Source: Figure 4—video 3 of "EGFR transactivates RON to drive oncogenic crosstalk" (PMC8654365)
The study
The authors ask whether and how EGFR and RON communicate at the plasma membrane of human cells, using biochemistry, receptor mutants, electron microscopy and single particle tracking.

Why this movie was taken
It is one of the examples of two-colour tracking of RON with RON, without added ligand, on live A431 cells stably expressing HA-tagged RON. Single receptors carry a quantum dot on a monovalent anti-HA Fab fragment: QD605 is shown in green, QD655 in magenta, so overlapping signal looks grey to white. Single panel, a small cropped field; axes are in µm (about 3.3 µm across). A coloured tail marks the previous 10 localizations of a tracked dot. Widefield imaging of the apical surface at 34–36 °C, 20 frames per s; the printed clock runs from 0.00 to 25.95 s. Brightness and contrast were enhanced. The supplement numbering in the captions is inconsistent, so the match to this example rests mainly on the file name.

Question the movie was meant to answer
How do two differently coloured RON receptors move relative to each other over time?

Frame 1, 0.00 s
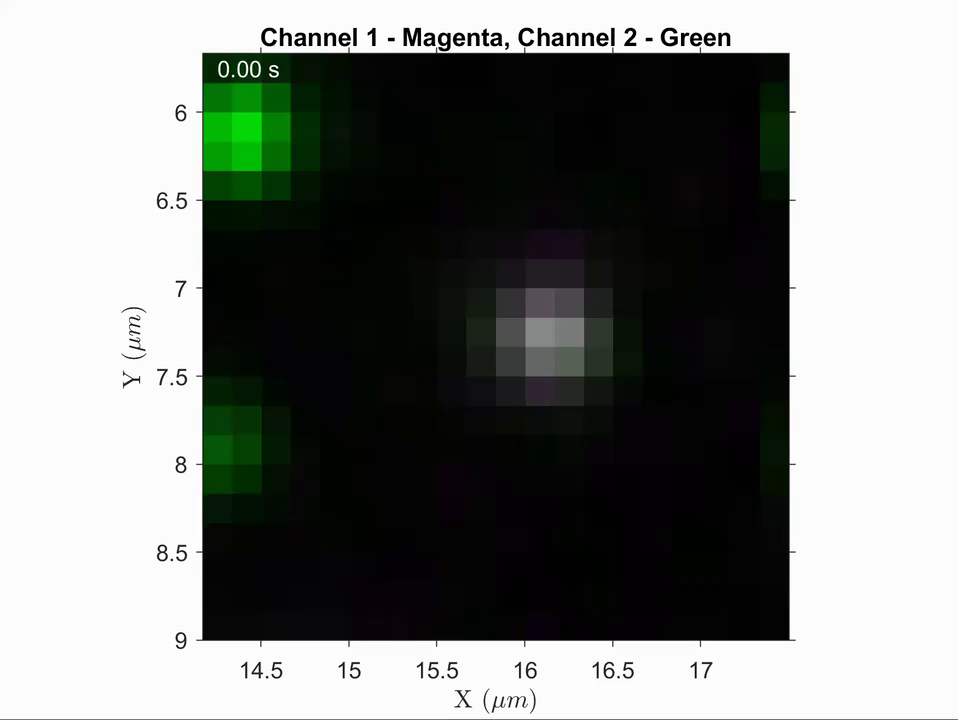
RON is a receptor tyrosine kinase that spans the plasma membrane of epithelial cells. Its extracellular part binds the ligand MSP, and its cytoplasmic kinase is activated when receptors pair and phosphorylate one another. Work on related receptors shows that unpaired molecules diffuse laterally in the membrane, hindered by the cortical cytoskeleton and crowding, and that partners slow down and move together while bound. RON, especially when overexpressed, is also known to associate and signal without ligand. Here A431 cells, which naturally carry very abundant EGFR, express HA-RON, and no ligand is added. Only a sparse subset of receptors is visible, each through a quantum dot on a monovalent Fab, which should not itself crosslink receptors. Unlabelled RON and EGFR are unseen neighbours.

At the start, one QD605-RON and one QD655-RON already occupy the same diffraction-limited patch of apical membrane, their signals nearly coincident. At least two other QD605-RON receptors lie more than a micrometre away with no visible QD655 partner. The overlapping pair is a candidate dimer or a shared larger cluster, but a single frame cannot exclude two receptors passing by chance or held in the same small membrane domain. Sustained, correlated motion would favour a physical complex; independent wandering would argue against it.

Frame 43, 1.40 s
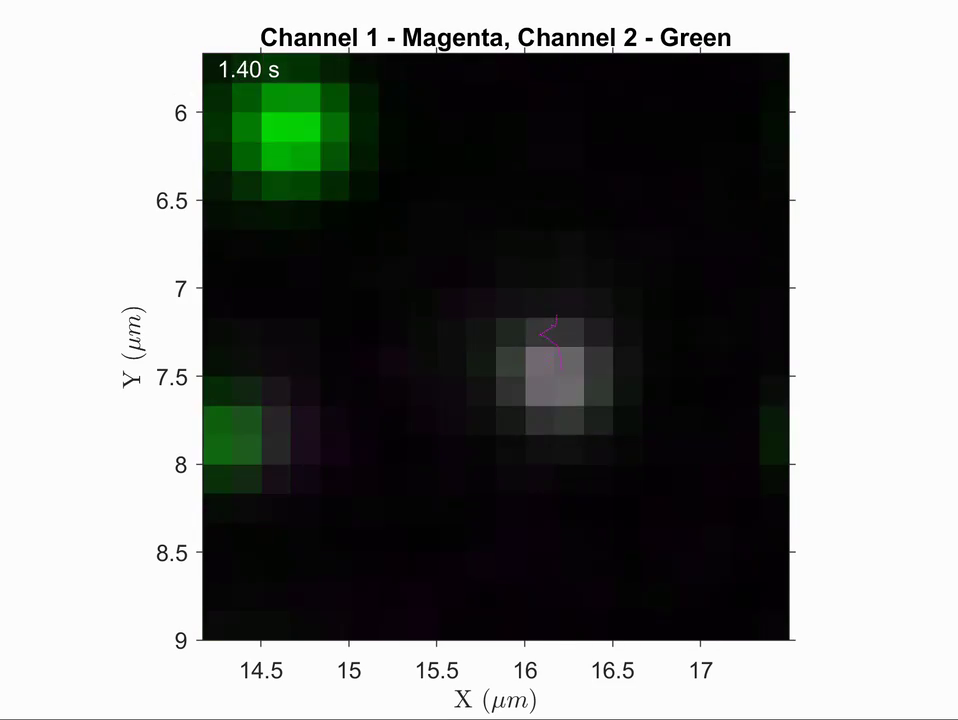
The RON pair stays together and moves as a unit, at first in small shared jitters and then in one larger step. For about 1.2 s the QD605- and QD655-labelled receptors wander within roughly 0.15 µm of membrane, and their frame-to-frame displacements match in size and direction while their centres stay within 0.05 µm of each other. Over the next 0.2 s both shift about 0.2 µm in the same direction and still overlap. Two receptors roaming separately inside a small domain would not jitter in step, so this favours a physical complex, or a domain so small that it carries both receptors as one body. The pause followed by a step might reflect temporary confinement by the cortical cytoskeleton and then escape. The shifting balance between the two labels is probably quantum dot emission fluctuation and does not by itself indicate dissociation.

A nearby QD605-RON roams more widely, drifting partly out of the field and returning about 0.3 µm from where it started, so the membrane permits faster diffusion and the pair's jitter is its own. The other QD605-RON intermittently has faint QD655 signal about 0.3–0.4 µm away, so it may not be unpartnered.

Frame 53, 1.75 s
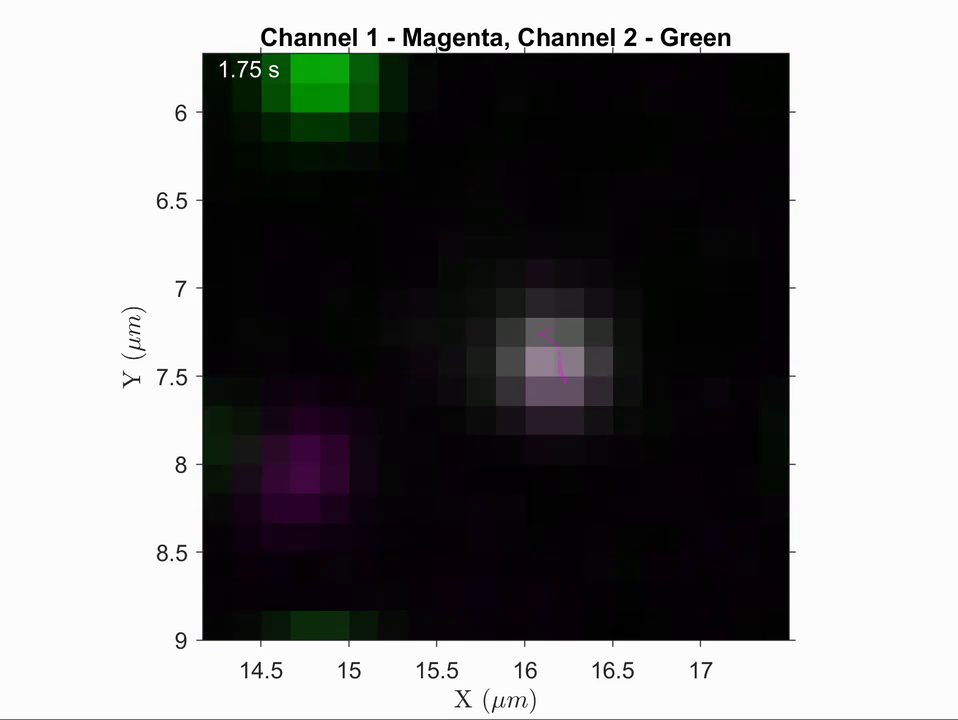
The two RON receptors finish their shared step, come partway back together and remain associated. Both labels travel a little further until 1.45 s, then retreat by about 0.15 µm by 1.75 s, so the pair made an excursion and partial return rather than a clean hop between two resting sites. Throughout, QD605-RON and QD655-RON stay within 0.04 µm of each other, so the changing blend of the two signals reflects their relative brightness, not parting. That both receptors reverse together supports a complex, or a very small domain moving as one body.

The neighbours provide a useful internal contrast. The upper QD605-RON covers roughly 0.4 µm between 1.60 and 1.65 s, so not all RON is held this tightly. Beside the left-hand QD605-RON, the QD655 signal is now clearly a separate, mobile receptor: it lies about 0.4–0.5 µm away and changes direction relative to its neighbour. These two look like nearby receptors rather than a complex, although the QD655 signal is too intermittent to show that they move independently.

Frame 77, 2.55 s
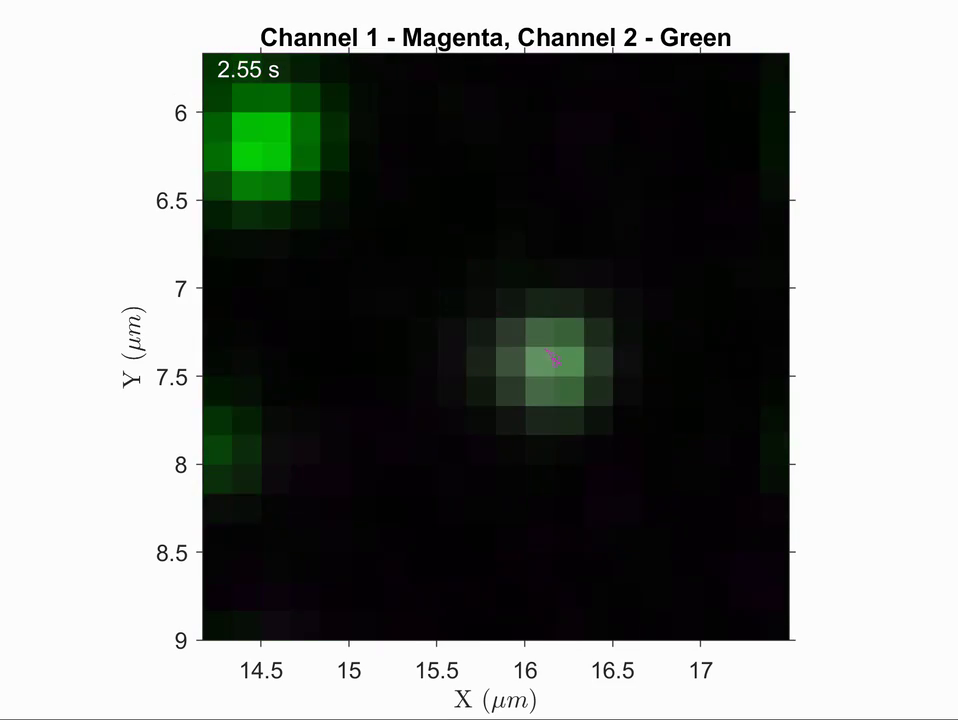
The two central RON receptors stay associated and become more confined, which fits a ligand-independent complex held in a small patch of membrane. Over 0.8 s they wander over about 0.15 µm but end within 0.05 µm of where they began, and the two labels still jitter in step. Their centres stay within about 0.05 µm; the largest offset, at 2.25 s, has gone by 2.55 s, which argues against dissociation. QD655 emission dims sharply at 2.35 s and only partly recovers, probably through quantum dot fluctuation.

Meanwhile, the upper QD605-RON wanders back and forth to a net displacement of about 0.5 µm, so the confinement is not general. The left-hand QD605-RON also moves little, so slow motion alone does not identify a pair; it may be corralled by cortical actin or bound to unlabelled RON or EGFR. Its QD655 neighbour is now too faint to follow.

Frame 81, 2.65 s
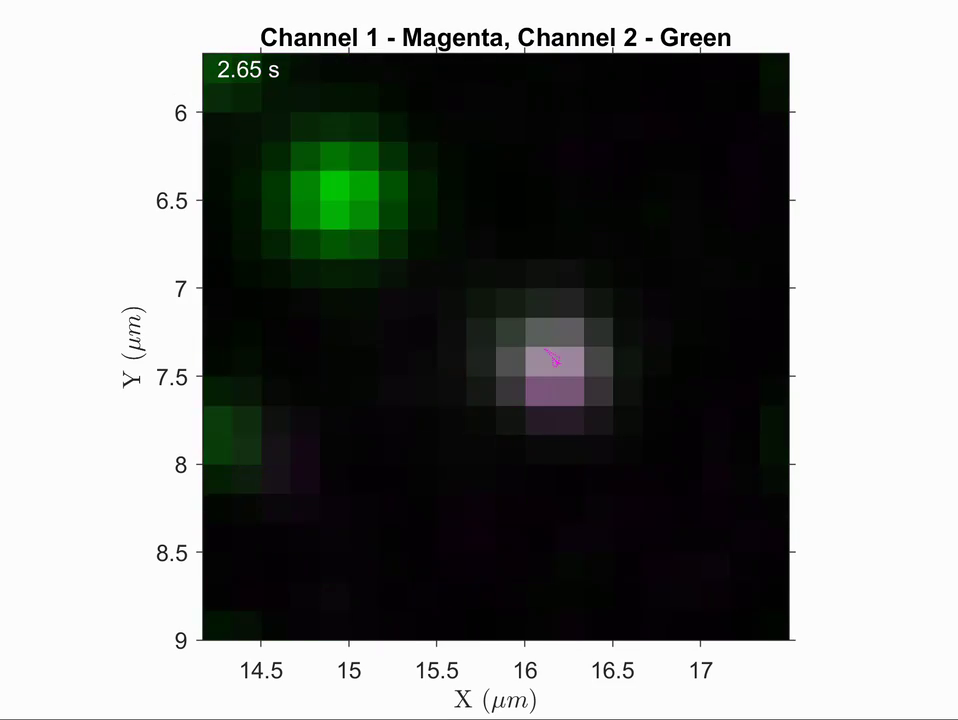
The central RON pair stays bound or co-confined while a neighbouring receptor diffuses freely, so the difference in mobility lies in the receptors' local state rather than in the membrane as a whole. Over 0.1 s the upper QD605-RON takes two successive steps of roughly 0.3 µm, ending about 0.5 µm from its start, whereas the pair shifts by about 0.05 µm. The steps bring the single receptor to about 1.5 µm from the pair, but random diffusion is enough to explain this; nothing indicates attraction. As it moves inward, a second, dimmer QD605-RON shows at the field edge behind it.

Within the pair, QD655 emission recovers, which supports reading its earlier dimming as quantum dot fluctuation rather than loss of the receptor. Its centre lies only about 0.04 µm from that of QD605, within localization and label-flexibility limits, so there is no sign of dissociation.

Faint QD655 signal also reappears about 0.4 µm from the left-hand QD605-RON, possibly the same unpaired neighbour.

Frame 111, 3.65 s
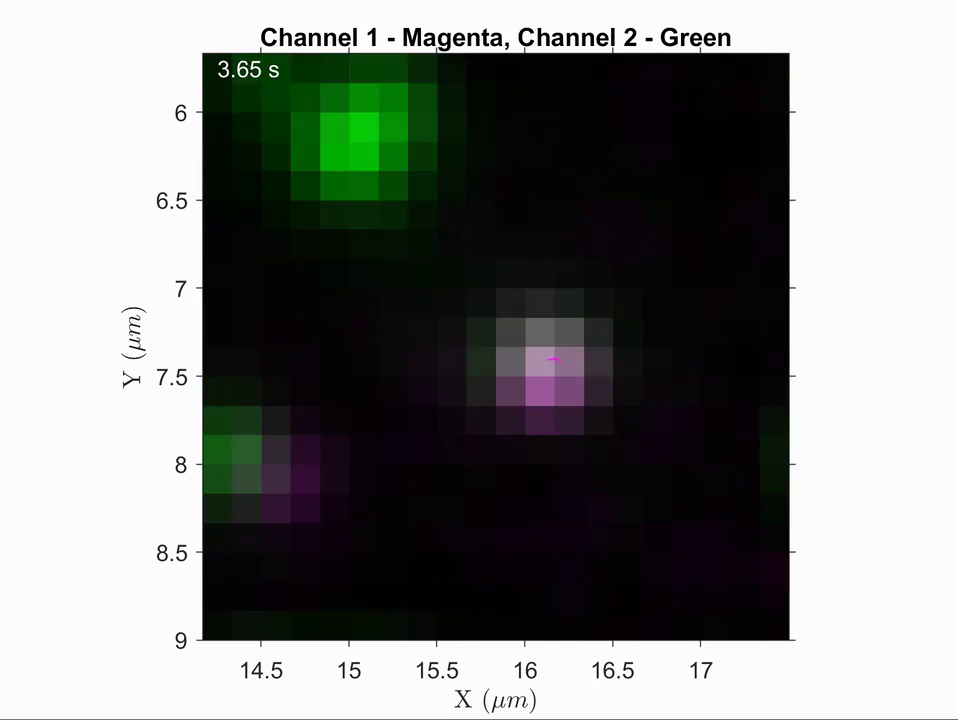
The central RON pair stays associated and confined for another second, extending the evidence for a stable ligand-independent complex or a tightly shared domain. Both receptors keep within about 0.1 µm, and their small movements remain matched from frame to frame. QD655 emission fades around 2.80 s, recovers by 3.00 s, fades again by 3.35–3.45 s and is bright at 3.65 s, each time back at essentially the same site. That is best explained by quantum dot blinking on a receptor that never left; repeated unbinding and rebinding would have to return it to the same spot every time. The labels never lie more than about 0.06 µm apart.

The upper QD605-RON alternates between regimes. It halts almost completely from about 2.75 to 3.15 s, moving no more than 0.03 µm, less than the pair itself, then resumes and covers about 0.5 µm between 3.45 and 3.65 s. It was briefly trapped, by the cortical cytoskeleton, a coated structure or an unlabelled partner, so arrest does not require a visible partner. Its stillness also shows that the pair's shared jitter is not movement of the whole field.

At the left, QD655 signal reappears 0.3–0.5 µm from QD605-RON. That is too far for direct contact, but its recurrence nearby leaves open overlapping confinement zones, so their independence remains unproven.

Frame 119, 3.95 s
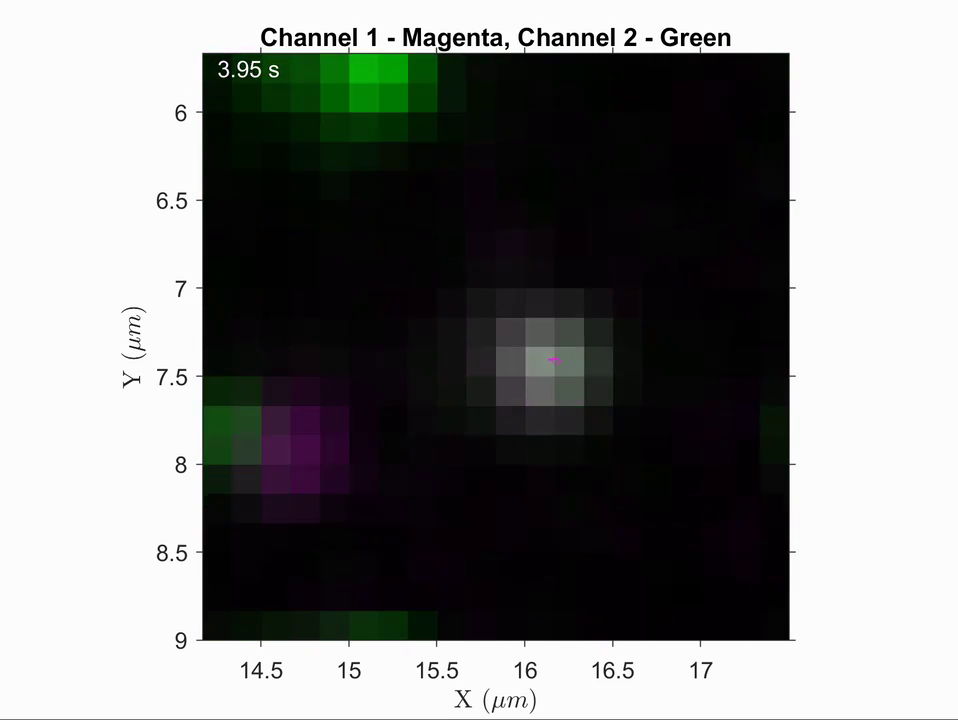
The central RON pair remains associated and held in place. Over 0.3 s neither label shifts by more than about 0.1 µm, and the tail stays a tiny knot. The QD655 offset seen at 3.65 s shrinks within 0.1-0.2 s, and by 3.95 s the two signals nearly coincide. The receptors therefore keep returning to full overlap, as expected for a bound pair or two receptors sharing a very small domain, though localization noise could explain the offset too. QD655 dims slightly, again probably dot fluctuation.

The upper QD605-RON moves only 0.1-0.2 µm between observations until 3.80 s, then jumps roughly 0.3 µm within 0.05 s, away from the pair. Such a step fits free diffusion, so lateral mobility persists in the nearby membrane.

At the left, QD655-RON brightens and shifts about 0.2 µm while QD605-RON moves less, and they stay about 0.4-0.5 µm apart. They look like neighbours rather than a complex, but a loosely shared confinement zone is still possible.

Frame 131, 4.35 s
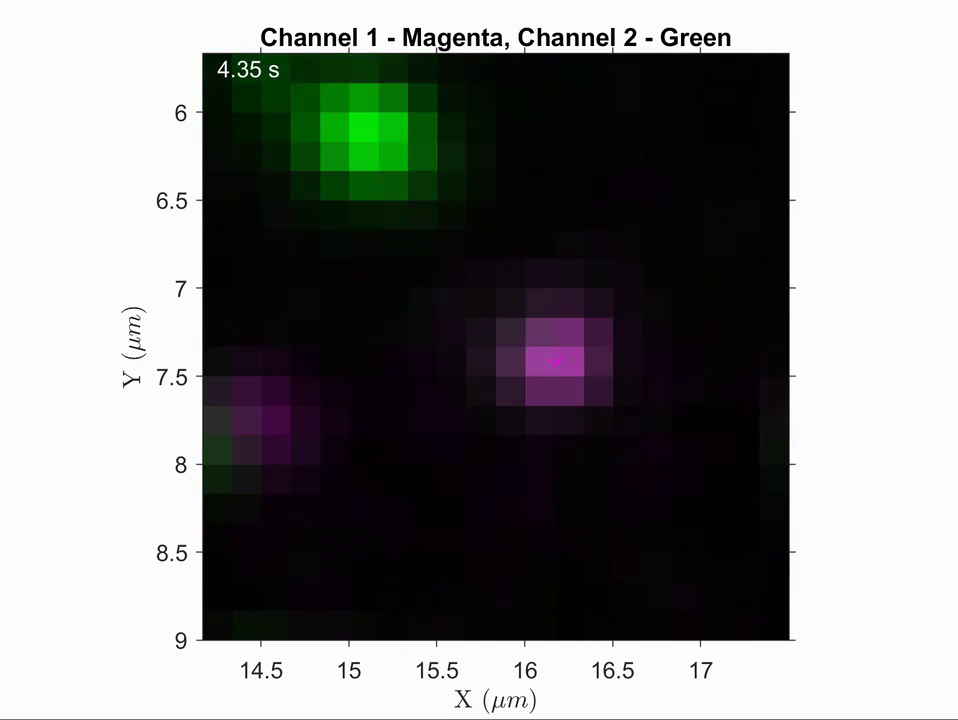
The central RON pair probably remains associated, but this time QD605 becomes the weaker label. Its signal falls between 4.05 and 4.20 s, partly recovers by 4.25 s and is weak again at 4.35 s, while QD655-RON stays bright within about 0.1 µm of the same site. No QD605 signal is seen moving away from the pair, so quantum dot fluctuation explains the loss better than receptor departure. While QD605 is weak, though, the frames show mainly that QD655-RON is still confined; they test joint motion less well.

The upper QD605-RON returns from the edge of the field, moving roughly 0.3 µm between 4.20 and 4.35 s, while the pair stays put. This again points to local restraint of the pair rather than generally immobile membrane.

At the left, QD655-RON fades, reappears and drifts toward QD605-RON, narrowing the gap from about 0.5 to 0.3-0.4 µm. That is an approach within reach of ordinary diffusion, with no evidence of binding.

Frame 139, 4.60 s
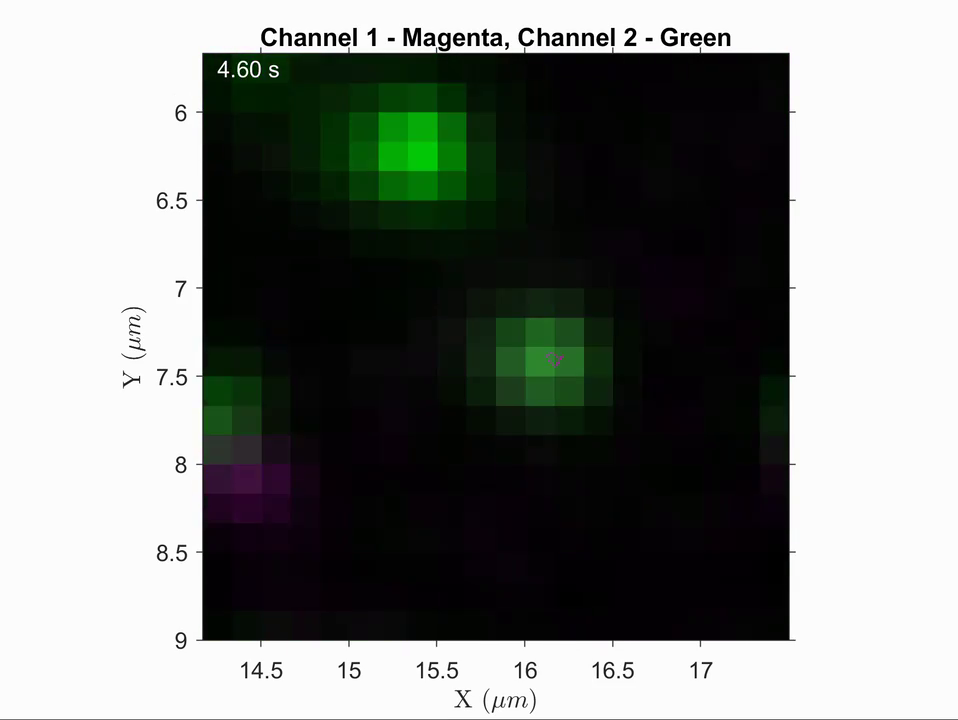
The central RON pair very probably stayed together through the QD605 dimming: QD605-RON regains signal at the same site and overlaps QD655-RON closely at 4.45 s. This supports fluctuation of the dot rather than receptor departure. QD655 then weakens by 4.55 s, so the labels exchange dominance while the receptors stay within about 0.1 µm. Both are clearly visible together only briefly, so persistent confinement is better supported here than shared motion.

The left-hand receptors behave differently. QD655-RON and QD605-RON come within roughly 0.2–0.3 µm around 4.45 s; QD655-RON then moves about 0.3 µm past its neighbour, which barely shifts, leaving them 0.3–0.4 µm apart with their order reversed. This strengthens the view that they diffuse independently, although they could still share a loose confinement zone, and QD605-RON is partly outside the field.

The upper QD605-RON moves about 0.3 µm, mostly after 4.45 s, again showing that receptors outside the pair remain mobile. It ends slightly closer to the pair, but still more than a micrometre away.

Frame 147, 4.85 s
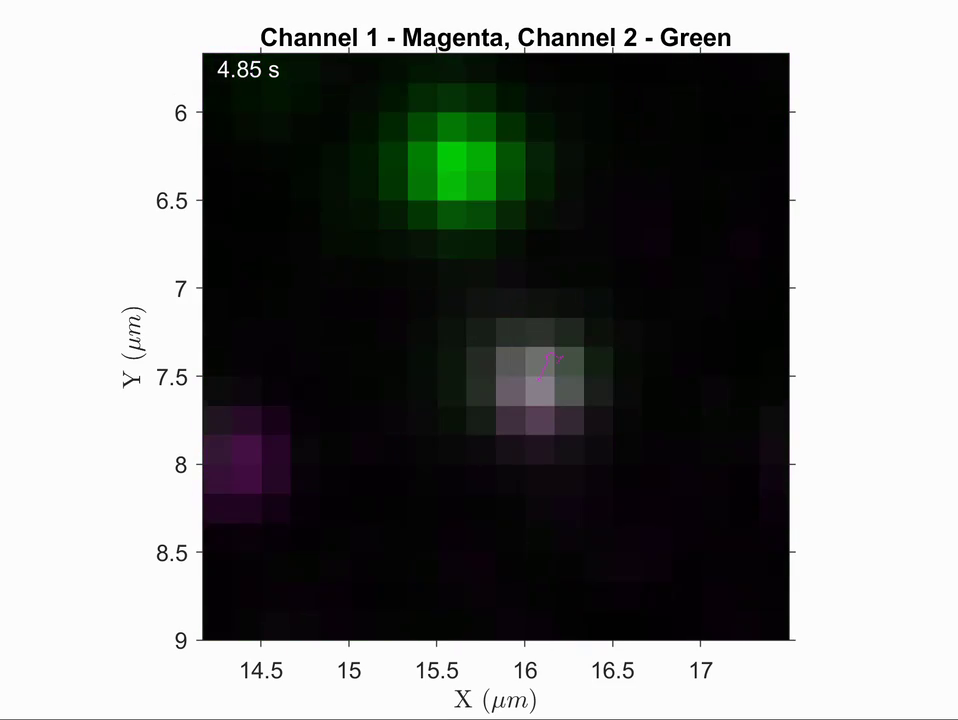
The central RON pair makes another small shared step, which adds to the support for a complex beyond mere persistence at one site. Between 4.65 and 4.75 s both labels shift by roughly 0.1 µm in the same direction, and the tail extends out of its knot. QD655-RON has regained brightness by 4.75 s. When QD605 dominates again at 4.80 s, it too lies at the new position, within 0.04 µm of QD655, so both receptors moved together. The pair then pauses there. A bound pair slipping within or between cytoskeletal corrals could do this, but so could a very small shared domain or local membrane movement.

The upper QD605-RON drifts about 0.3 µm over the same interval, in a different direction, which argues against uniform movement of the whole membrane. It remains about 1.3 µm from the pair.

At the left, QD605 signal is lost by 4.80 s while QD655-RON stays nearby. QD605-RON either left the field or its dot went dark, so this does not test their independence.

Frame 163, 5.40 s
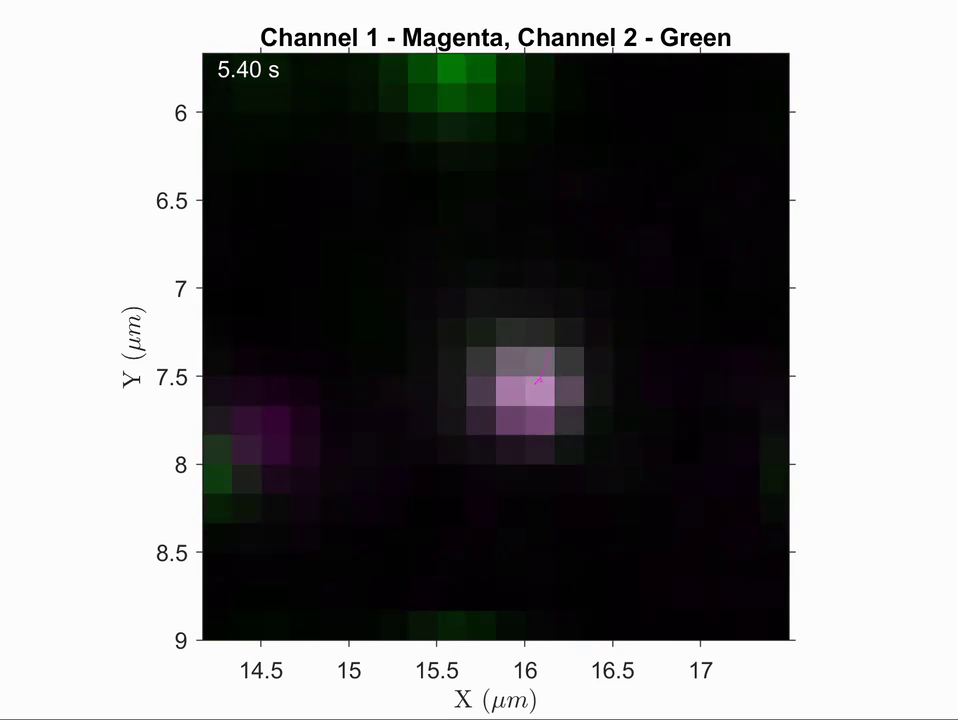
The central RON pair settles after its shared step and stays associated, so the step moved both receptors to a new resting site. Over 0.55 s the joint signal shifts by less than about 0.1 µm and the tail contracts into a new knot. QD655 emission weakens around 4.95 and 5.20 s and recovers each time at this site, which fits dot fluctuation. A complex caught in another small corral would behave this way, but two receptors sharing one tiny domain remain possible.

The upper QD605-RON moves away by about 0.3 µm within 0.1 s, drifts sideways, then reverses and reaches the field edge by 5.40 s, so it is still diffusing freely.

At the left, QD605-RON is visible again by 5.15 s, close to QD655-RON. QD655-RON then moves off to about 0.4 µm while QD605-RON barely shifts, supporting a brief encounter without stable binding. Faint signals at the opposite borders line up with these edge receptors and are probably wrap-around from image processing, not new RON.

